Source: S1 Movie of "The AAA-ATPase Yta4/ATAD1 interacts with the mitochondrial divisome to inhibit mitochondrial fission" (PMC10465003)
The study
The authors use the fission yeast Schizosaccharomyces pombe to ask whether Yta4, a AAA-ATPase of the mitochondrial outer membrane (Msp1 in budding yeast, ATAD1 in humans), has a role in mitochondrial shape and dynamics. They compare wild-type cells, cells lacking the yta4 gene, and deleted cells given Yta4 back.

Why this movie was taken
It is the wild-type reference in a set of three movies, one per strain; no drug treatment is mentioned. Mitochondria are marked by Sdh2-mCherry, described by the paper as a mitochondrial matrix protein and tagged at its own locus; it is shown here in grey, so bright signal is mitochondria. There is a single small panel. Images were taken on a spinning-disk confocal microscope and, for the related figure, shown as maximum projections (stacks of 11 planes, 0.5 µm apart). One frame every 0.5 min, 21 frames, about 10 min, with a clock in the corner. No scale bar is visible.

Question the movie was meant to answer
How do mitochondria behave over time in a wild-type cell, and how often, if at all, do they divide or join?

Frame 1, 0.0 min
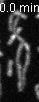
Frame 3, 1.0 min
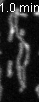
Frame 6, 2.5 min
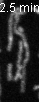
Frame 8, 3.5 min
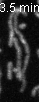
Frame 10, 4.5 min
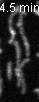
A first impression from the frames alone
A focal Sdh2-bright spot lasts the whole movie, becomes a blind knob, and is the exact place where the new connection forms. Seen: the bright spot moves with the arm from 0.0 min, fluctuates without spreading away, becomes compact at 8.0 min, and by 8.5-9.0 min is the bright end of a short inward-pointing knob, with the lower tubule leaving from the arm's side. At 9.5-10.0 min this knob is where the outer tubule joins. Known: matrix content can mix quickly after fusion, whereas inner-membrane respiratory complexes spread more slowly, so one continuous tubule need not even out its Sdh2. Inference: either two tubule ends overlapped unfused for minutes and one was later freed as the knob, or a short folded side branch or dense inner-membrane domain marked a site ready to fuse. The first reading would weaken the notes' best fusion candidate; the second would mean branch sites are set up well before they join.

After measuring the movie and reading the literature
Long-lasting bright mitochondrial spot becomes a stub, touches neighbour
In one normal yeast cell a bright patch of a mitochondrial protein rides along the same tubule for about ten minutes, shows up as the end of a short stub, and that stub then touches a neighbouring tubule; this happened once, and nothing shows that the patch chose the meeting place.

Tests this claim needs but cannot get here: z-stacks to see whether the spot is a fold, a content-mixing marker to show fusion, and many cells to show that spots predict junctions. The one comparison I could run came out weak: among 9 long-lived bright tracks in six movies, the sequence spot, stub, contact is clear only in this one. Several of the others are poor comparisons, so this is a count and not a rate.

The observation holds. One tubule arm carries a spot 1.5-2.3 times the cell's median tubule in every frame, the brightest interior point in 18 of 21. Automatic linking finds it in 19 of 21 frames; no other track in this cell exceeds four. It stays 8-13 px from the arm's free end for the first 5.5 min, so it travels with the arm. At 8.0 min it moves to the arm's inner side, and at 8.5-9.0 min it is the tip of a short stub. The gap to the outer tubule, 29-40 grey levels, fills to 74-77 at 9.5-10.0 min. At 7.0-7.5 min a second bright point lies 5-7 px away, so identity there is inferred. The contact has only two frames.

What the spot is cannot be settled. In simulation a short fold, an overlap of two ends, a branch point and a crossing all give about 1.5-2.0 times. A freed, thin, uniform stub should be dim at its tip, 0.8-0.9; it reads 1.76-2.27 times the cell median. But against the adjacent lower arm it is only 1.29 in the last frame before contact, which weakens the argument against two overlapped ends. My best reading, about even odds, is a small folded or out-of-plane side branch, perhaps with denser protein.

That the spot marks a site ready to join is unsupported. A protruding stub is the part a neighbour touches first. In S4, untreated wild type, a spot of about 3 times sits at a free tubule end in 17 of 18 frames and gains no arm. The fusion the authors mark in this cell lies about 7 px from the spot, judged by eye. The last contact may be overlap in projection.

The paper prints this cell in Fig 1F with the spot unremarked and no fusion arrow at the last contact; Fig 2 and the response files add nothing. Patchy respiratory complexes are known in human cells and tip-to-side joining is standard. What is left is one real, modest case in one cell.

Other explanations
1. Stable local Sdh2 enrichment or mCherry clump at what becomes a stub tip, without a fold (about 25%). For: a WT cell in S4 carries a compact spot, about 3x, at a free tubule end in 17 of 18 frames; the freed knob tip stays bright. Against: the main spot's width and intensity fluctuate. 
2. Two unfused tubule ends overlapping for minutes, one later freed (about 20%). For: simulated 5-px overlap gives 1.85x; in frame 19 the upper arm runs straight into the knob while the lower arm leaves from its side; local excess is only 1.29x in frame 19. Against: still above the 0.8-0.9x expected for a freed end; the overlap must hold one position for 8 min. 
3. A separate object passing above (about 5%). Against: co-movement with the arm in frames 1-15. 
Separate questions, not alternatives for the spot: chance location of the contact is not excluded, since the stub is the part of the arm nearest the neighbour. Overlap in projection instead of fusion is not excluded; 11 planes are acquired and shown as a projection.

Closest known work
PMC2912852 (opened at passages), the nearest: human cells with tagged respiratory complexes, including SDHB. Same: inner-membrane complexes are patchy and even out more slowly than matrix proteins. Differs: human cell-fusion assay over hours, complex II is the more evenly spread one, and no spot is followed to a junction. What is left as new: one S. pombe spot followed for 10 min to a stub and a contact. 
PMC3486901 (opened at passages): tip-to-side fusion is a standard way branch points form, and overlay gives false branch points. Same geometry and same projection caveat. Differs: no intensity mark. 
PMC9725753 (abstract; passage search in a check gave no match): ER-associated nodes gather fission and fusion machinery in mammalian cells. Same idea of predefined sites; differs: ER and protein nodes. 
PMC10465003 (source): same cell, spot not reported in the passages read.

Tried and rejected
1. Simple crossing of two tubules: rejected because the spot travels with one arm. 
2. Noise or hand-picking: automatic linking recovers a 19-of-21-frame track against at most 4 frames for other tracks in this cell. 
3. Clipping: only frames 1 and 2 reach 255. 
4. All tips or short pieces bright: arm's free tip 1.01-1.35x, left rod median 0.97-1.25x and maximum 1.07-1.61x, small round fragment 1.05-1.68x. Tips are not generally bright, though a small piece reaches about 1.7x, near the spot's weaker frames. 
5. Brightness alone to separate explanations: simulated junctions 1.6-1.8x, folds 1.5-2.0x, overlap 1.85x, crossing 2.0x overlap too much; the first reader's summation test is also limited by maximum projection. 
6. Counting arms on a ring to test prediction across tracks: finds the late contact but gives false rises in frames 1, 7, 11 and flickers at the S3 branch point (1-3), so it supports no rate.

